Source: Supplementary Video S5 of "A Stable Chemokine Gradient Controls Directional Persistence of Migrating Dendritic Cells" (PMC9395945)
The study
The authors place mouse dendritic cells on a flat, fibronectin-coated surface in a microfluidic chamber, use laminar flow to set up or change soluble gradients of the chemokine CCL19 (a ligand of the receptor CCR7), and film the cells live to ask how they read such signals.

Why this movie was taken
It follows a single cell at high magnification (63x oil, confocal) during a controlled change in the gradient. The cell is an LPS-matured, bone marrow-derived dendritic cell from a Lifeact-EGFP mouse; Lifeact-EGFP labels F-actin and is shown in gray. There is one panel. The red triangle labelled CCL19 marks the presence of a stable gradient; the label "CCL19 gradient removal" marks its absence. The gradient is removed 2.5 min after the start. The chemokine itself is not shown. Images are 2 s apart, for about 5 min; the clock is in min:s. Scale bar 10 µm.

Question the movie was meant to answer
Do the actin organisation and shape of a dendritic cell depend on the chemokine gradient, and if so, how and on what timescale?

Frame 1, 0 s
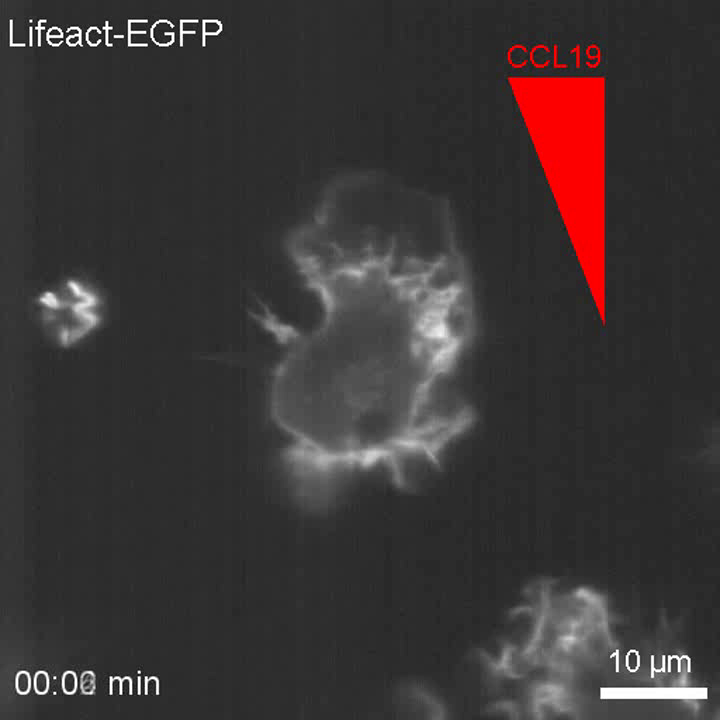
A mature dendritic cell reads CCL19 through CCR7, a G-protein-coupled receptor spread over its surface. In motile leukocytes generally, receptor signalling through Gi, PI3K and Rac drives Arp2/3-branched actin, which pushes out a thin lamellipodium, while RhoA and myosin II contract the sides and rear. A gradient can bias where each module operates, so the cell both polarises and steers. Lifeact-EGFP reports only where F-actin is, not receptor activity or myosin. The experiment asks whether this front needs continued gradient input, or whether the polarity, once established, sustains itself after the gradient is withdrawn at 2.5 min.

With the gradient present, the cell is already polarised along it. Toward the CCL19-rich side it spreads a broad, smooth-edged sheet roughly 10 µm deep, faint because it is probably thin, with a slightly brighter actin rim. Behind the sheet, F-actin is denser in a ridged band at its junction with the cell body and in a tangled patch along one flank, probably dorsal ruffles or folds. The body interior is F-actin-poor within a cortical outline, and the opposite end carries a bright cortex with short spikes, possibly retraction fibres. One frame cannot show whether the sheet is advancing; the orientation fits gradient sensing but does not prove it.

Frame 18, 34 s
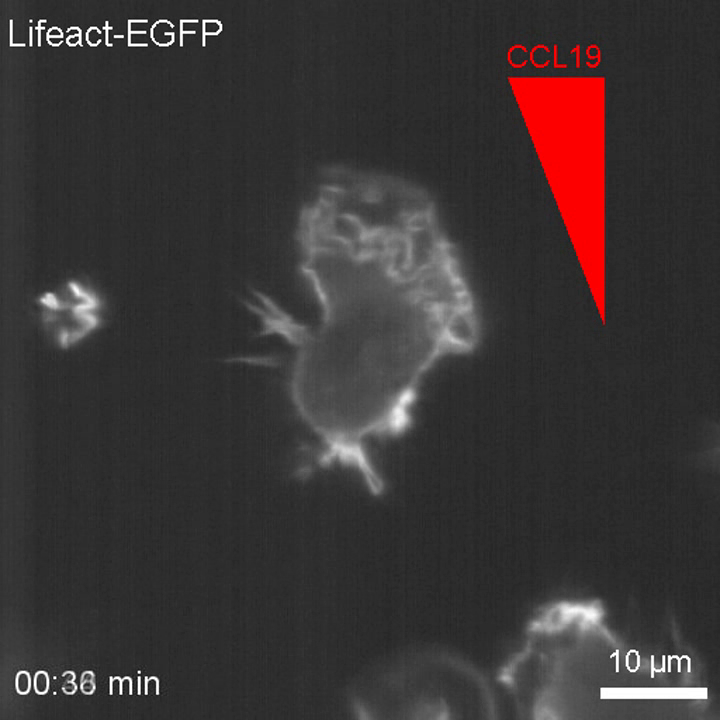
The dendritic cell keeps its front toward CCL19 while its rear retracts, so with the gradient present its polarity is maintained by continual actin remodelling. The leading margin gains less than about 1 µm, but the ridged F-actin band and the cell body move forward several micrometres into the sheet. The once-smooth lamella is now filled with curved folds, and the dense flank patch has opened into a looser network continuous with it. These are probably dorsal ruffles built by Arp2/3-branched actin, although a slight focal shift could also reveal folds.

Meanwhile the rear narrows. Its broad side protrusion collapses into a compact, F-actin-rich knot, and the spiky base gathers into a tapered tail, as expected if RhoA–myosin II contraction is pulling it in, though myosin is not labelled. On the concave flank, the spike tips stay nearly fixed as the nearby body margin withdraws, supporting the retraction-fibre reading there. This is the baseline for gradient removal.

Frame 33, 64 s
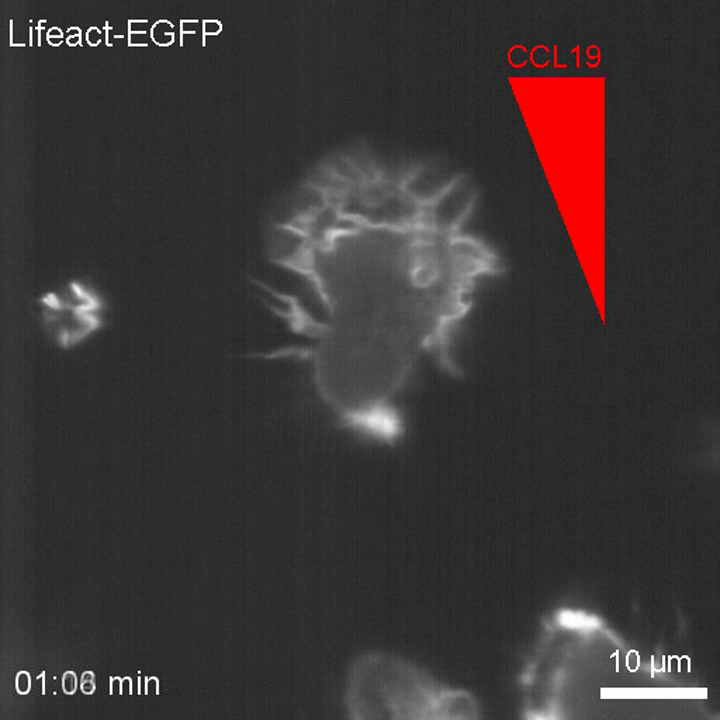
With CCL19 still present, the dendritic cell keeps a single front-rear axis while it rebuilds both ends. Its front advances about 2 µm up-gradient and fans out to both sides. From about 44 s the smooth margin gives way to radial F-actin ribs and pointed projections, first along the flank that carried the ruffle network and then around most of the front. These could be filopodia-like bundles or lamellipodial folds seen edge-on. Behind them, the ridged band sharpens into a transverse actin line at the body boundary. A ring about 2 µm wide also forms near that flank, perhaps a closing ruffle or macropinocytic cup, but no cargo is labelled to test this.

The rear retracts faster: the flank knot fades by about 48 s, and the forked tail then shortens by roughly 5 µm into a compact F-actin-rich cap, consistent with actomyosin contraction. The opposite flank's fibres persist, their tips still largely anchored. Front shape is thus dynamic even before gradient removal; polarity is the steadier baseline.

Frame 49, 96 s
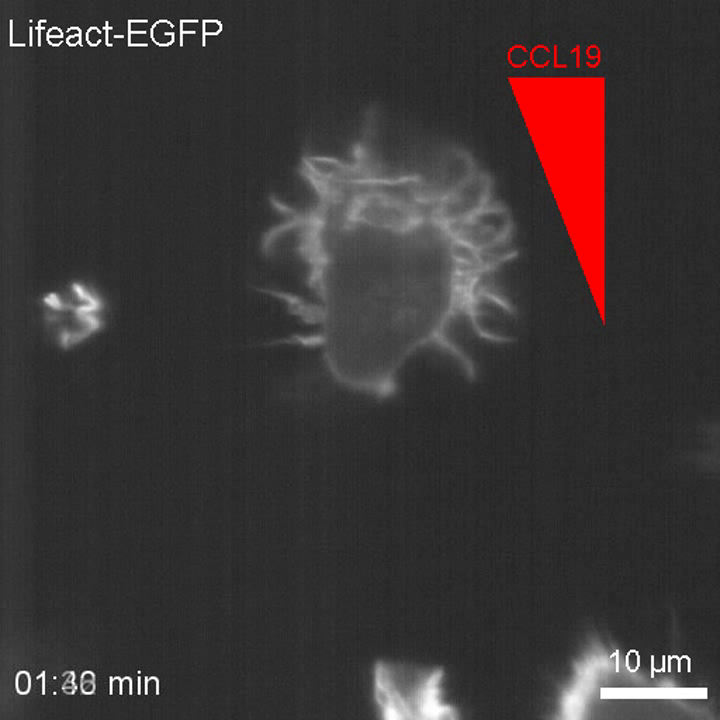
With CCL19 still present, the dendritic cell keeps its front and rear in place and becomes more compact. Its rear moves up-gradient by about 4 µm while the front boundary of the body advances only about 1 µm, leaving the body shorter and broader. The rear F-actin cap shrinks steadily: it has lost roughly half its dense area by about 80 s, is a point by about 88–90 s and only a small dim knob by 96 s. Probably the tail has been drawn in and its actin disassembled, although a focal change could add to the dimming.

The leading margin gains about 3 µm, but its outermost part is faint. Behind it, F-actin reorganises into stacked transverse ridges, and from about 86 s curved loops extend along both flanks. Such loops fit edges of folded, sheet-like veils better than straight filopodia. The small ring fades by about 80 s, leaving macropinocytosis untested.

The neighbouring cells' visible edges withdraw down-gradient, so the up-gradient movement is not shared by every visible edge.

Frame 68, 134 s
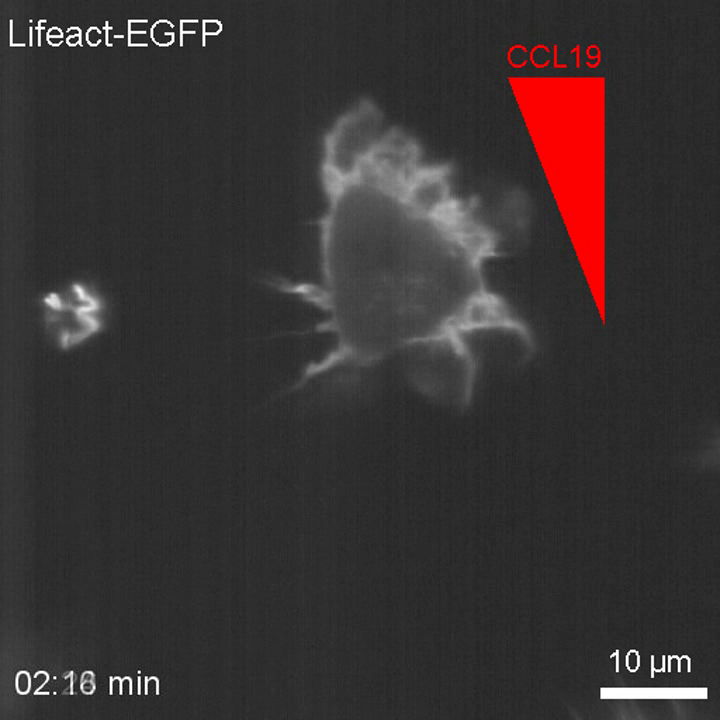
With CCL19 still present, the dendritic cell redistributes its front actin, and its up-gradient advance stalls. The transverse ridges fade by about 116 s. The veils on one flank collapse almost to a thin cortex, while those opposite merge by 134 s into a dense ruffled band along an oblique front. Probably Arp2/3-driven assembly persists there as neighbouring protrusions lose out. The body changes from an upright block to a wedge, widening by 2–3 µm toward that flank, so the polarity axis is less steady than I suggested, although its front still faces broadly up-gradient.

An F-actin-edged loop at the leading corner extends about 2 µm by 116 s, then turns around: from about 120 s it withdraws with increasing speed, losing about 1 µm by 134 s as its interior fills with ruffles. The rear still moves nearly 3 µm up-gradient and loses its knob. At one rear corner a haze sharpens into a tapered fibre, which was either assembled or brought down into focus; at the other, faint signal between curved projections supports the veil interpretation. Skewing and front withdrawal both begin before gradient removal, so their onset cannot be attributed to it.

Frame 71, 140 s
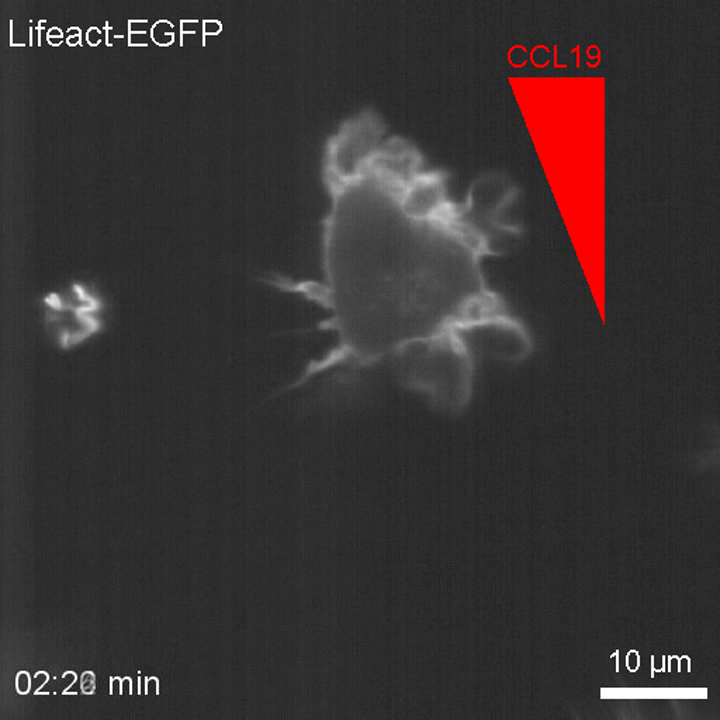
With CCL19 still present, the dendritic cell keeps its wedge-shaped body and rear fibres nearly still while its thin veils are remodelled, so peripheral actin turns over faster than the body changes shape. The leading-corner loop shortens by nearly 1 µm more, now at about 0.15–0.2 µm/s, continuing a withdrawal that began roughly 20 s earlier. The ruffled band behind it becomes brighter and more folded, with clearer pockets. Probably branched assembly no longer keeps pace with disassembly and contraction at this corner.

Elsewhere sheets still appear. Beyond the oblique ruffled front, a faint haze resolves by 138 s into a rounded veil about 5 µm across, with an F-actin rim and internal ribs. Arp2/3-driven assembly could be extending or folding a sheet lifted off the substrate, or the sheet could simply have swung down into the confocal plane. The two rear-corner projections also close into loops with faint signal between their edges, which strengthens the veil reading. Because several loops sharpen together, a small focal change may contribute. All this carries the gradient-on label, so it belongs to the baseline.

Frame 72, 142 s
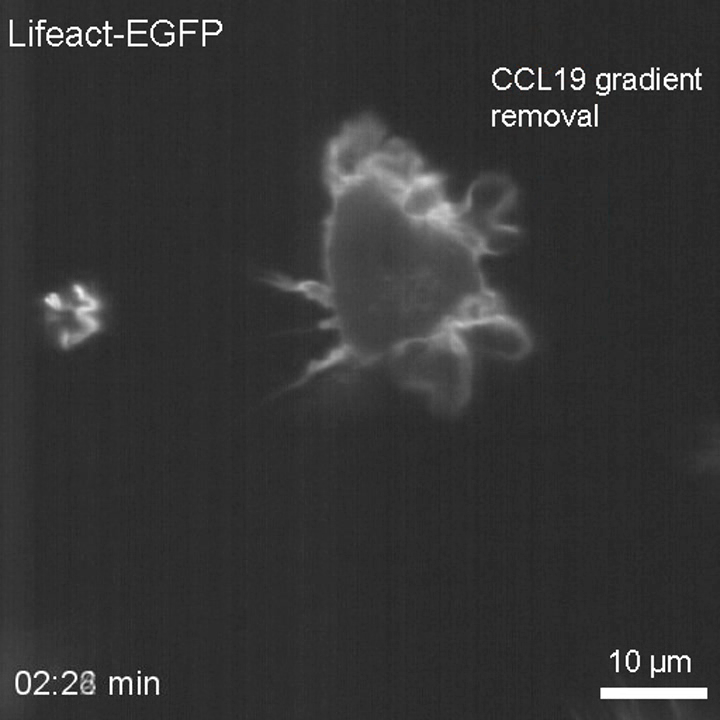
The dendritic cell shows no abrupt response as the label changes to CCL19 gradient removal. Its wedge-shaped body, flank loops and anchored rear fibres are almost unchanged, and the rim of the rounded veil becomes more continuous. The leading-corner ruffle, however, withdraws by another 0.4 µm, at the pace it had already reached with the gradient on. The response must therefore be judged as a change in an ongoing retreat, not as the start of one.

The zero point is also a little soft: the blended clock digits show that each image averages about four time points (here 2:22–2:28), so events closer than about 8 s cannot be ordered. A lag is expected, because the flow must first replace the chemokine around the cell, and then CCR7 signalling and existing actin filaments must decay. The label does not say whether any uniform CCL19 remains, which matters because uniform ligand could sustain protrusion without giving it direction.

If the front depends on gradient input, its ruffles should now shrink or spread around the cell; if polarity sustains itself, they should persist or regrow. In epithelial cells, sheet-like ruffles need continuous Rac1 activation (PMC8042924).

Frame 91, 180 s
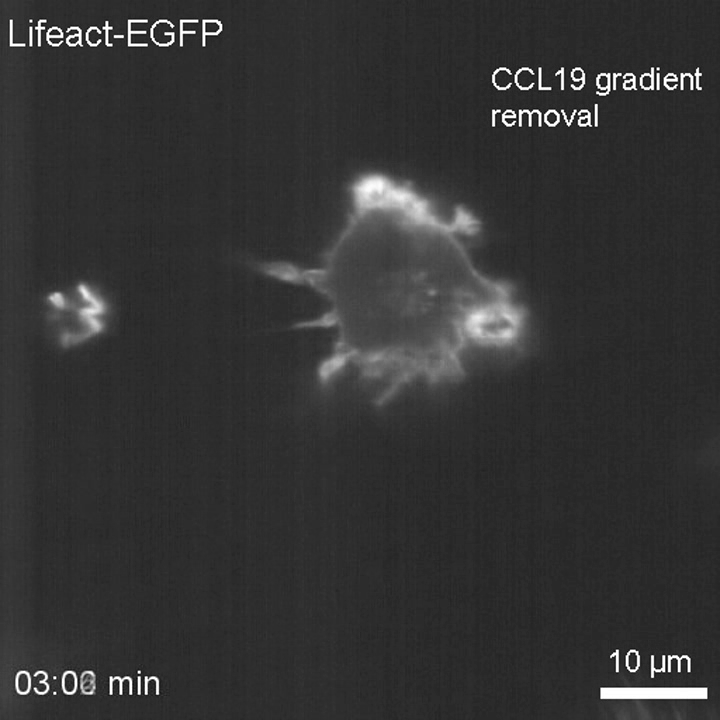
After the gradient is removed, the dendritic cell pulls in veils all round and gathers their F-actin into compact caps, so its broad protrusions probably need continued CCL19 input. The leading margin withdraws about 5 µm, nearly 4 µm of it in the first 20 s, whereas the body boundary behind it retreats little more than 2 µm. This retreat had already begun and peaks at about 0.2 µm/s around the label change, so its onset is not a removal response. The newer events are the collapse of the rounded veil to a knob, the condensation of a rear-corner loop into a ring, the crumpling of the neighbouring veil into ribs, and a loss of about 15% of the cell's footprint. The leading-corner ruffles become a dense cap.

Probably CCR7–Rac signalling falls, and the sheets fold inward, which could brighten Lifeact without new polymerisation. In epithelial cells, shutting off Rac1 likewise collapses ruffles onto bright, compact folds through contraction (PMC8042924). A focal change alone is unlikely, because the neighbouring cell's F-actin patch stays similar, but a mechanical effect of the flow switch is possible.

The body rounds, yet separate actin caps remain, so depolarisation is not complete. One rear-corner fibre shortens to a stub, while the upper flank fibres persist, probably through adhesion.

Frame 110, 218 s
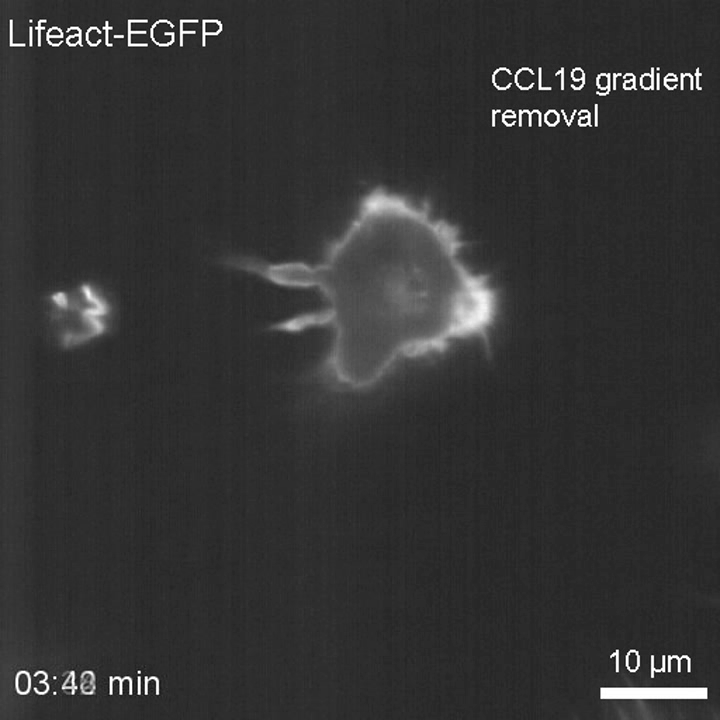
The dendritic cell loses its F-actin-rich front and shifts toward a compact body bounded by cortex, so polarity now weakens beyond the partial collapse I described earlier. The leading cap thins and withdraws about 1 µm into a narrow band with short microspikes. The crumpled rear veil disappears within the first half of the interval. The rear-corner ring closes into a dense cap, then flattens against the body, its outer edge pulling in about 3 µm. Probably Arp2/3-built sheets are not being replaced while their remaining actin is disassembled or folded into the cortex. The microspikes could be residual bundles or retraction fibres.

Where the rear veil collapsed, the body pushes out a smooth lobe by 2–3 µm with only a thin F-actin edge, perhaps pressure-driven, like a slow bleb. This down-gradient bulge is not yet a new front. The flank fibres thicken, and the upper one becomes a two-edged spindle, suggesting that adhesions outlast the front. No broad lamellipodium has regrown.

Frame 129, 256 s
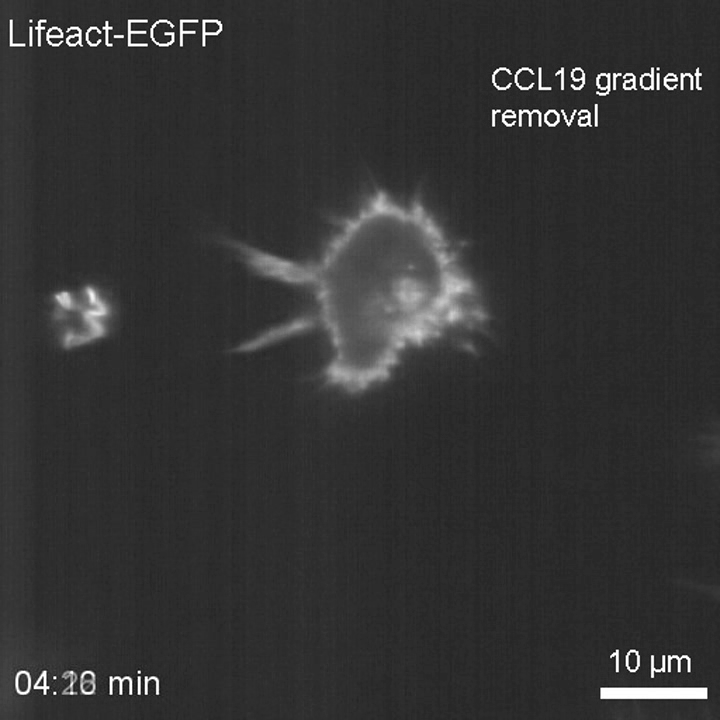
The dendritic cell is now losing its compact F-actin caps and spreading actin around its whole edge, as expected if CCR7 signalling no longer favours one side. The densest remaining cap is not the old front but the one left on the flank by the collapsed rear-corner veil. From about 236 s it loosens into a broad, ragged band with short spikes, its outer limit drawing in by about 1 µm. The old front's narrow band thins further. The formerly smooth cortex becomes finely ruffled and spiky almost all round. The asymmetry that remains, with the thickest F-actin on that flank and toward the lobe, therefore no longer points up the former gradient.

The lobe hardly advances, but from 244 s its tip flattens and gains a thicker F-actin edge. Cortex reassembly like that of a stalled bleb would fit; a new front does not. The lower flank fibre reaches about 3 µm farther out, so it could be extending, not only retracting.

An internal F-actin spot brightens by 224 s and broadens into a patch about 3 µm across, perhaps a central actin pool or basal adhesive structure. Because spikes, fibre and patch sharpen together, the cell settling or a focal shift may contribute.

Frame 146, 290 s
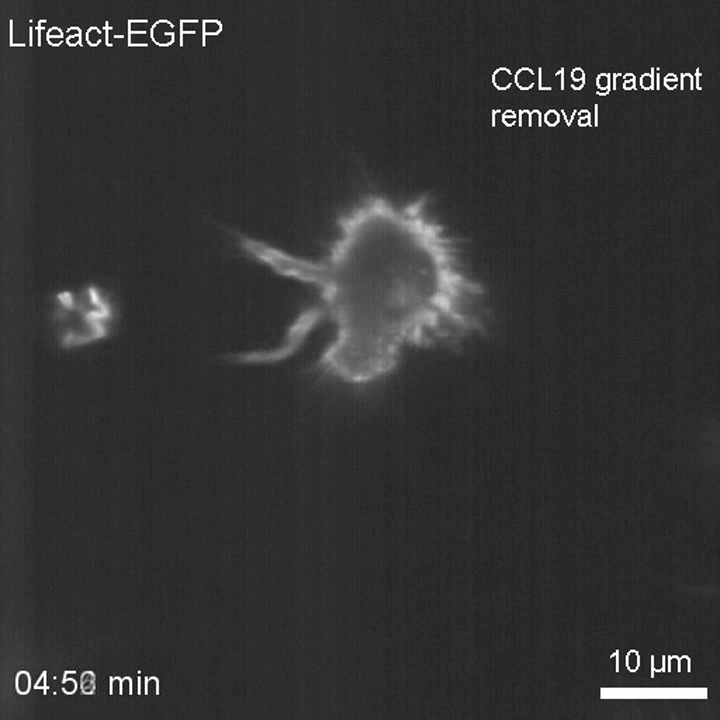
The dendritic cell has not rebuilt a broad front almost 2.5 min after gradient removal; it holds its place with a spiky cortex. The flank band loosens into separate radial microspikes, and the narrow edge at the old front also carries spikes while its position barely changes. Probably the branched network on the flank is thinning and leaving bundled filaments. F-actin is now thickest on that flank and around the lobe and thin at the old front, so the remaining asymmetry is not a memory of the gradient direction. The lobe's thick F-actin edge thins after about 272 s and its tip withdraws by less than 1 µm, so it is not becoming a replacement front.

The lower flank fibre reaches nearly 2 µm farther out by 276 s, then bends sharply between 278 and 284 s, and its tip draws back by more than 1 µm. A fibre under tension should stay straight, so it has probably gone slack, perhaps because its outer attachment slipped. Flow alone fits poorly, since the upper fibre stays straight and two-edged.

The internal patch fades while the spikes stay sharp, favouring a transient actin structure over focus alone. In this one cell, veils collapse within tens of seconds of removal, but an uneven cortex lasts minutes.

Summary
A dendritic cell senses CCL19 through CCR7. In leukocytes generally, such signalling drives Rac–Arp2/3 actin assembly at the front, while RhoA–myosin II contracts the rear. Lifeact-EGFP shows only the resulting F-actin. With the gradient present (0–140 s), the cell held a broad front toward CCL19 and moved about 9 µm up-gradient by 96 s as its tail was drawn in. The front itself was restless: a smooth sheet at 0 s became ribs and folded veils by 64–96 s, then a skewed ruffled band by 134–140 s. Advance stalled at about 116 s, and the leading corner then withdrew about 2 µm before the label changed.

The removal label appears at 142 s. By 180 s the leading margin had withdrawn a further 5 µm and veils around the cell had collapsed into F-actin caps, probably because assembly no longer balanced disassembly and contraction. The cell's footprint, about 500 µm² at 140 s, fell by about 15% by 180 s and 30% by 256 s. By 218 s the body was compact and had pushed out a smooth lobe at its former rear. By 256–290 s F-actin formed spikes around most of the edge, and no broad front had regrown.

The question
Partly. In this cell, actin organisation and shape changed after gradient removal: 140 and 142 s show veils and ruffles, 180 s shows them collapsed, and 218–290 s show a compact, spiky cell without a broad front. Collapse takes tens of seconds, while spreading of cortical actin takes minutes. This fits a need for continued CCL19 input, as sheet-like ruffles in epithelial cells need continuous Rac1 activity (PMC8042924). However, the leading corner began withdrawing roughly 20 s before the label and speeded up smoothly through it, so the start of front retreat was not caused by removal. The better evidence is the loss of all veils, the shrinking footprint and the failure to regrow.

The movie does not show whether the cell lost the gradient's direction or CCL19 altogether. In companion movies of the same study, cell tracks nearly stop lengthening once CCL19 is taken away, and lengthen less once it is on both sides. This movie lacks a flow-switch control, a chemokine readout, gradient restoration and replicate cells. CCR7 and myosin involvement remain inferred.

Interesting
First, the remaining asymmetry lies mostly across the old gradient: fibres project from one flank while the opposite flank, where a rear-corner veil collapsed, keeps the thickest F-actin at 218–256 s. By 290 s this has weakened and the lobe edge is as thick, while the old front is thin. This may reflect where veils collapsed, or flow or adhesion, rather than memory of CCL19. Confidence is low to moderate. Reversing the flow without changing chemokine would test it.

Second, flank fibres change after the front collapses. The upper one thickens and becomes two-edged; the lower lengthens by about 3 µm from 218 to 256 s and nearly 2 µm more by 276 s, then bends and draws back by more than 1 µm. The cell may be extending them, perhaps as narrow folded sheets, rather than merely leaving retraction fibres. The lengthening is fairly clear; the mechanism is not. Membrane and adhesion markers, z-stacks and formin or Arp2/3 inhibition would help.

Third, a smooth lobe with a thin F-actin edge appears at the former rear by 218 s, then gains actin and stalls. It could be a slow, pressure-driven bulge relieving contraction. Confidence is low. Membrane and myosin imaging, with myosin inhibition, would test this.

